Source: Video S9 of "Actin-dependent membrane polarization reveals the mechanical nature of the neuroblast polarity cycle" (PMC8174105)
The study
The authors image asymmetrically dividing neuroblasts (neural stem cells) in brain explants from third-instar Drosophila larvae, following the plasma membrane and polarity proteins through division, and use drugs to test what actin and membrane cholesterol contribute.

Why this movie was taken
It compares the polarity protein Miranda in an untreated neuroblast and in one treated with methyl-β-cyclodextrin (15 mM in the methods), used to test the role of cholesterol. GFP-Miranda (worniu-GAL4 driven; green in the merge) reports Miranda; RFP-His2A (native promoter; magenta) marks chromatin, also in surrounding cells. Panels, left to right: GFP-Mira, RFP-H2A, merge. Images are maximum intensity projections. The opening clip is labelled 'untreated'; the treated cell is expected in a later clip, where the clock may restart. Time-lapse stacks were taken every 20 s (0.5 µm steps). The clock is in min:s, from -11:40 in the first frame to 14:40 in the last; its zero point is not stated. No scale bar is visible.

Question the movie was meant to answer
Where is Miranda found as a neuroblast divides, and does cyclodextrin treatment change its distribution or not?

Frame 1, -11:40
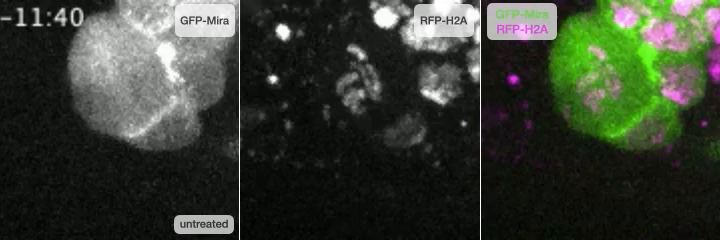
The large cell is a neuroblast, a neural stem cell that divides unequally to renew itself and bud off a small ganglion mother cell (GMC). From other work, Miranda binds the plasma membrane in interphase, and in prophase the kinase aPKC drives it off, starting at the apical pole; it returns only to the basal cortex (PMC5783611). Miranda carries fate determinants such as Prospero and Brat, and cleavage then delivers it to the GMC. The experiment asks whether this distribution depends on membrane cholesterol, which methyl-β-cyclodextrin extracts; this untreated cell is the reference.

The neuroblast appears to be in prophase: its chromatin has condensed into separate, thick threads, loosely arranged and not yet aligned on a plate, whereas the smaller neighbours keep rounded, interphase-like nuclei. Miranda is not yet a clean basal crescent. It fills the neuroblast and is brighter in the half away from the small cells, though the projection superimposes surface cortex on cytoplasm and cannot separate them. It is strongest where the neuroblast meets the small cells, as a line and a bright patch. Those cells are probably recent progeny carrying inherited GFP-Miranda, so their side probably marks the future basal pole. The contact signal could belong to either cell's membrane, so it does not yet prove that the neuroblast is polarized.

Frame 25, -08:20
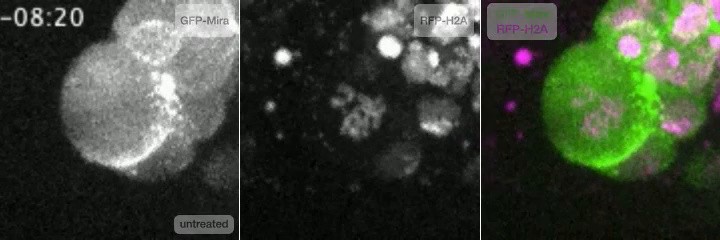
The neuroblast is rounding up for mitosis and moving Miranda from its apical half to a basal crescent. Its flattened, angular border with the small cells bows outward within about the first two minutes, so the neuroblast becomes nearly spherical and pushes into its neighbours. In other cells, rounding comes from actomyosin tension in the cortex together with internal pressure, which probably applies here.

Miranda's brighter apical pool falls by about 15%, while the basal edge brightens by about 30% into an arc that follows the neuroblast's new curvature and continues onto cortex beyond the contact with the lower small cell. This makes a neuroblast-side pool much more likely than in the first frame. The apical loss fits aPKC displacing Miranda there, but the projection cannot tell membrane from cytoplasm, and the cell's middle also dims, so bleaching may contribute. The opposite side has no comparable rim. The crescent is still uneven, with bright clumps near the progeny that may partly belong to their membranes, and much Miranda remains diffuse.

The chromosomes have drawn from spread threads into a tighter cluster but form no plate, suggesting late prophase or prometaphase; spindle capture cannot be seen with these markers.

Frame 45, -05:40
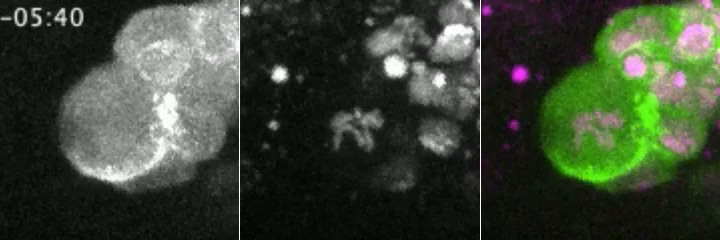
The neuroblast is in prometaphase: its chromosomes are being rearranged, but no metaphase plate has formed. Over about two and a half minutes the rounded cluster opens into separate arms, then becomes a broader, flatter group with arms trailing toward the Miranda crescent. Spindle microtubules are probably pulling on the kinetochores while the arms lag behind, but neither is labelled.

Meanwhile, Miranda extends along the basal cortex. The crescent lengthens and becomes more continuous: its clearly enriched arc on free cortex, with no progeny against it, grows from roughly 20 degrees to about 60 degrees, so this part clearly belongs to the neuroblast. Its peak was already near the top of the display range, so a further rise there could not be seen. The opposite cortex still lacks a rim, which fits continued exclusion by aPKC. New Miranda probably comes from the cytoplasm, though considerable diffuse signal remains.

The clumpy patch beside the progeny persists without spreading into a smooth arc. It lies toward one end of the crescent, so it is a poor guide to the basal pole and may partly be progeny membrane.

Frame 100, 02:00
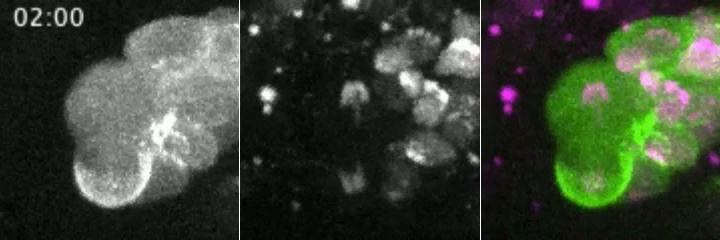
The neuroblast divides its chromosomes along the Miranda axis and begins unequal cytokinesis. From about -03:20 to -00:40 its chromosomes gather into a broad, ring-like group lying across that axis, probably a tilted metaphase plate. By 00:40 the chromatids have separated into two sets with trailing arms, one moving toward the crescent, so anaphase began near clock zero. In other work, apical Pins and Mud anchor astral microtubules through dynein, which would explain this alignment.

By 02:00 a furrow sits closer to the basal end, pinching off a small bud lined by Miranda up to the neck while the large future neuroblast has no Miranda rim. Cortical Miranda is therefore being partitioned into the forming GMC, although diffuse signal remains in both halves. Basally biased myosin and an asymmetric spindle probably shift the furrow.

The clumpy patch stays beside the neighbouring progeny, outside the bud, which strengthens the case that much of it is theirs.

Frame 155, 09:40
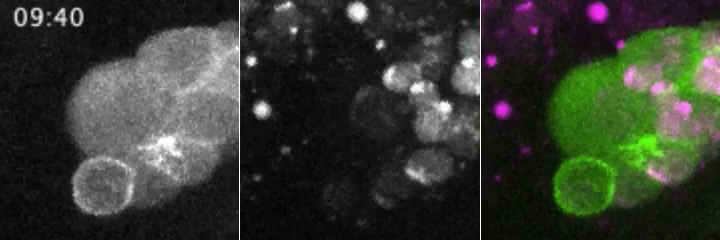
The neuroblast completes its unequal cleavage and returns toward interphase, leaving the Miranda-rich cortex in the GMC. By 03:20 the furrow has closed around a small round daughter, though abscission cannot be judged here. Miranda now rings this whole cell, including its new face against the neuroblast, where the furrowing bud had only an open cup. Presumably little active aPKC is present in the GMC, so nothing keeps Miranda off the new membrane.

The sister chromatin condenses into compact telophase masses by 03:20. Both sisters then rebuild nuclei: the neuroblast's chromatin swells into a large, dim nucleus as its histones spread out, and the GMC's does the same on a smaller scale, leaving a faint round nucleus by 09:40. The neuroblast also relaxes against its neighbours, and keeps diffuse Miranda but no cortical rim.

The GMC ring dims modestly after about 05:40. In other work Miranda is degraded in the GMC, freeing Prospero to enter the nucleus; that may be starting, but bleaching could contribute. The progeny's clumpy patch persists.

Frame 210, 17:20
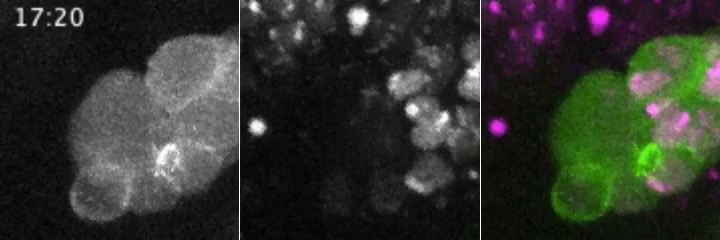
The newborn GMC is losing its cortical Miranda, while the neuroblast stays in an interphase-like state without rebuilding a crescent. The GMC ring dims steadily rather than abruptly, and by 17:20 it stands only weakly above the cell's diffuse signal. Bleaching or global decline explains part of this, since diffuse Miranda falls by about a fifth in both the neuroblast and the GMC's interior after 09:40. The ring's excess over that interior falls by more than half, so Miranda is probably also being released from or degraded at the GMC cortex. The progeny patch stays bright, but it is too close to the display maximum to serve as a bleaching control. Whether Prospero is freed to enter the nucleus cannot be seen.

The two sisters stay pressed together, and the GMC settles more broadly against the neuroblast as that cell becomes less round, consistent with low cortical tension after mitosis. The neuroblast's nucleus is now barely detectable, probably because its chromatin is dispersed, though focus could contribute.

The progeny's clumpy patch gathers into a compact loop, perhaps as their contacting membranes rearrange. The upper neighbour bulges more distinctly, but its chromatin does not clearly show mitotic entry.

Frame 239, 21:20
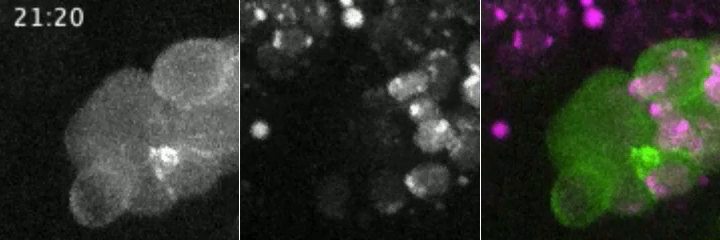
The newborn GMC is losing the last of its distinct Miranda ring, while the neuroblast stays in an interphase-like state with diffuse Miranda and no new crescent. The decline is slow and continuous: by 21:20 only a faint outline remains, most blurred where the GMC meets the neuroblast. The GMC's interior is still darker than its edge, probably because the nucleus excludes Miranda, so the remaining protein appears cytoplasmic or weakly cortical. Release, degradation and bleaching could all contribute, and this movie cannot separate them.

Both sisters keep losing their roundness. The neuroblast's free edge becomes more angular and the GMC lengthens against it, as expected if cortical tension stays low.

The older progeny's Miranda loop reorganises into a compact knot with thin lines along neighbouring cell borders, supporting a membrane-associated pool at their contacts. The upper neighbour rounds up and shows a clearer Miranda outline. Its chromatin shifts into edge clumps around a dim area, but forms no clear condensed chromosomes, so mitotic entry remains unproven.

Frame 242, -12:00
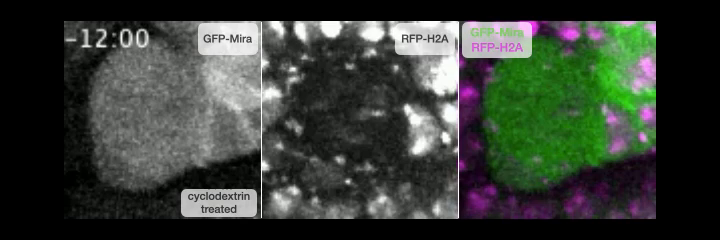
The movie now moves to a different, cyclodextrin-treated neuroblast, so nothing here is a continuation of the untreated cell, which shows no further change before its clip ends.

The treated neuroblast appears to be in interphase or very early prophase. Its chromatin is only a few faint streaks, less obviously condensed than the threads in the untreated cell at a similar clock time. The cell is broad and not yet rounded, and it lies flat against smaller cells that are probably its progeny. The lobe at one end of its outline is probably another small cell rather than part of the neuroblast: it holds its own faint round nucleus and only about half the neuroblast's Miranda signal. Miranda fills the neuroblast almost evenly, with no basal crescent. The strongest Miranda signal is in and between the brighter neighbours, as in the untreated lineage, and probably includes protein inherited from earlier divisions.

The lack of a crescent cannot be blamed on cholesterol loss, because the untreated cell also began with mostly diffuse Miranda. The test comes as this cell enters mitosis: whether Miranda gathers basally, stays diffuse or also occupies the apical cortex.

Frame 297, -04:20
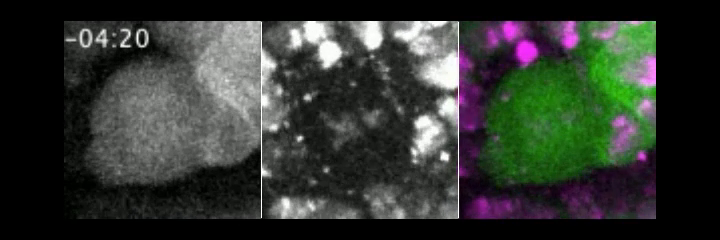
The treated neuroblast appears to be entering mitosis without building a basal Miranda crescent. From about -07:00 its faint chromatin streaks gather into irregular central clumps, suggesting late prophase or prometaphase, though they form no plate and remain dim. By a similar clock time the untreated cell's basal rim stood about 1.5 times above its interior. Here no stretch of edge rises consistently above the interior, and the faint line at the border with the lower progeny becomes less distinct. Miranda also lacks an apical rim, so it has not simply spread around the whole cortex.

Miranda is instead redistributed inside the cell. It first rises by about 20% in the cytoplasm on the presumed apical side, while staying low over the nuclear region until about -07:30. It then leaves that side and rises by nearly 30% in the cell's middle, around the chromatin, by -05:20. This order suggests that the nucleus excludes Miranda until its envelope breaks down and Miranda enters, perhaps also associating with the spindle; neither structure is labelled.

The neighbouring small cell, with its own nucleus and dimmer Miranda, bulges out by -09:40 and then flattens against the neuroblast, giving the pair an angular outline. Cholesterol extraction may weaken Miranda's membrane retention or cortical organisation; delayed mitotic progression remains possible.

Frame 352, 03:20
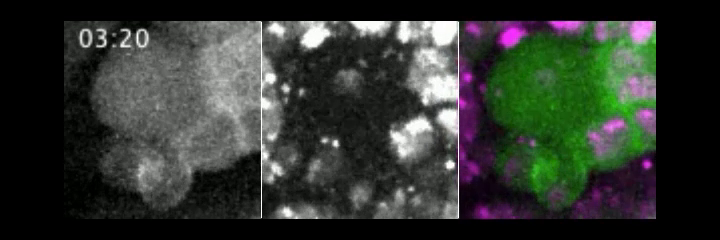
The treated neuroblast completes an unequal division although Miranda never forms a clear basal crescent beforehand. Its chromatin aligns into a plate by -03:00, and by 00:40 two sets separate toward opposite ends. Miranda remains largely diffuse through metaphase, slightly stronger around the plate, with no apical rim. Because this cell reaches metaphase, a mitotic delay can no longer explain the missing crescent; cholesterol loss probably impairs Miranda's basal recruitment or retention, directly or through cortical polarity.

The neuroblast's own outline becomes visibly round as it pulls clear of the dim neighbouring small cell by 00:40, then pinches off a small bud next to that cell by 02:00. Spindle alignment with the cleavage axis and size asymmetry therefore survive without a visible crescent.

A thin Miranda outline appears around the bud and persists on the presumptive GMC, although the bud's interior starts dimmer than the neuroblast, which keeps much diffuse Miranda. This may be late recruitment, resembling the "telophase rescue" seen in neuroblasts with constitutively active aPKC (PMC5783611). The bright spot beside the GMC lies where the other small cell overlaps it, so it is not secure evidence of enrichment.

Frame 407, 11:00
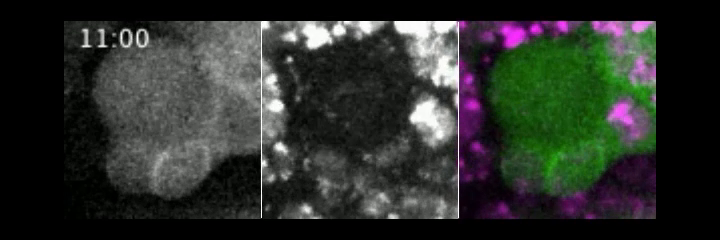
The treated GMC now carries a clear Miranda outline of its own, while the neuroblast returns to an interphase-like state with only diffuse Miranda. From 03:20 to 04:20 the GMC's edge brightens unevenly: the side facing the neuroblast and the older small cell becomes about twice as bright as the GMC's interior, while its free side shows only a thin outline. The bright spot seen earlier at the overlap is continuous with this edge, so it is at least partly GMC signal. This supports late membrane recruitment despite the missing metaphase crescent. The GMC's interior also brightens while the neuroblast stays constant, so the GMC may partly be moving into the imaged depth, but the contact edge gains more than the interior does.

Through 05:40 the outline stays strongest where the GMC meets the older small cell. Two abutting membranes may add signal there, but the older cell has no comparable rim elsewhere. The outline then fades, leaving a thin arc by 11:00, much as in the untreated GMC. Turnover and bleaching could both contribute.

The neuroblast's compact chromatin spreads and is barely detectable by 07:00, so mitotic exit proceeds. The GMC gradually settles broadly against the neuroblast and older progeny, as cortical tension probably falls.

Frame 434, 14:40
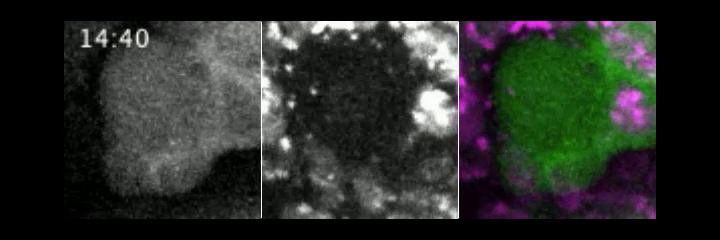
The treated GMC loses most of its remaining Miranda outline, while the neuroblast stays in an interphase-like state with diffuse Miranda and no crescent. The arc at the GMC's contact with the older small cell fades steadily from about 12:00. By 14:40 only faint traces remain there and along the border with the neuroblast. This resembles the untreated GMC's slow loss, so cyclodextrin does not visibly prevent this later clearance, although release, degradation and bleaching remain inseparable.

The lineage also becomes more compact. The GMC and older progeny flatten against the neuroblast, the indentation between neuroblast and older cell fills in, and the neuroblast's free edge straightens. Low cortical tension with continued adhesion could explain this, as in the untreated lineage.

Comparing the two cells, the main difference is in mitosis: the treated neuroblast lacked the basal crescent before anaphase, yet still divided unequally and showed late Miranda enrichment on its GMC. One cell per condition cannot establish how consistent this is, or whether cholesterol acts directly on Miranda.

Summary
Neuroblasts renew themselves by dividing unequally. In other work, apical aPKC displaces Miranda from the membrane, so Miranda and its fate determinants collect basally and enter the ganglion mother cell (GMC).

The untreated neuroblast starts in prophase with largely diffuse Miranda, brighter in its apical half (-11:40). It rounds up, and by -08:20 that apical pool has fallen while a basal crescent forms, which then lengthens through prometaphase. Chromatids separate along the Miranda axis by 00:40, and at 02:00 the furrow pinches off a small bud lined with Miranda. By 03:20 Miranda rings the GMC; this ring fades to a faint outline by 21:20, faster than the diffuse signal, while the neuroblast returns to an interphase-like state without a crescent.

In the cyclodextrin-treated neuroblast, Miranda gathers on the presumed apical side of the cytoplasm, then moves to the cell's middle by -05:20, probably as the nuclear envelope breaks down. Chromosomes align by -03:00 and separate by 00:40, yet Miranda stays diffuse. The cell still buds off a small GMC by 02:00. Miranda then outlines that GMC unevenly, strongest by about 04:20 on the side facing the neuroblast and an older small cell, and nearly disappears by 14:40. Both GMCs settle against their neuroblasts as the cells lose roundness.

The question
In the untreated neuroblast, Miranda occupies the basal cortex from about -08:20 through metaphase, with a rim about 1.5 times its interior, and is then partitioned into the GMC (02:00 to 03:20), alongside a diffuse pool. In the treated cell the distribution differs: no basal crescent or apical rim appears from -04:20 through metaphase and anaphase (-03:00 to 00:40), and only a thin outline forms on the bud from 02:00.

The difference is clear for these two cells, but the movie answers the general question only partly. It shows one cell per condition, and projections could hide a weak crescent beneath diffuse signal. It cannot show that cholesterol loss itself, rather than another drug effect, is responsible, nor whether apical aPKC was disturbed. In another movie of this study, an apical aPKC cap that began forming before cyclodextrin was added lasted until about cleavage, so the drug does not quickly remove an established cap.

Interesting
1. The treated GMC gains a Miranda outline after metaphase polarity failed. This could be telophase rescue. Constitutively active aPKC also blocks the metaphase crescent yet allows Miranda back at telophase (PMC5783611), so falling aPKC activity need not be the cause. The enrichment on the contact side is fairly secure, the mechanism a guess. Imaging aPKC with Miranda, and testing Miranda lacking its membrane-binding motif in treated cells, would help.

2. The treated neuroblast divides unequally without a visible crescent, so daughter size asymmetry may not need Miranda polarity before anaphase. I am confident for this cell. Neuroblasts lacking both Dlg and Pins lose size asymmetry through altered myosin timing (PMC5680339), so some apical polarity may persist here. Imaging Pins, myosin and the spindle, and measuring daughter volumes in many treated cells, would distinguish these.

3. In the untreated lineage, a bright Miranda patch beside older progeny persists and reorganises into a loop and then a knot, while the new GMC's ring fades. It may be a stable pool at progeny contacts, or internalised membrane. Its persistence is clear, but it is near the display maximum, so its stability cannot be measured. Membrane and endosome markers with photobleaching of the patch would help.

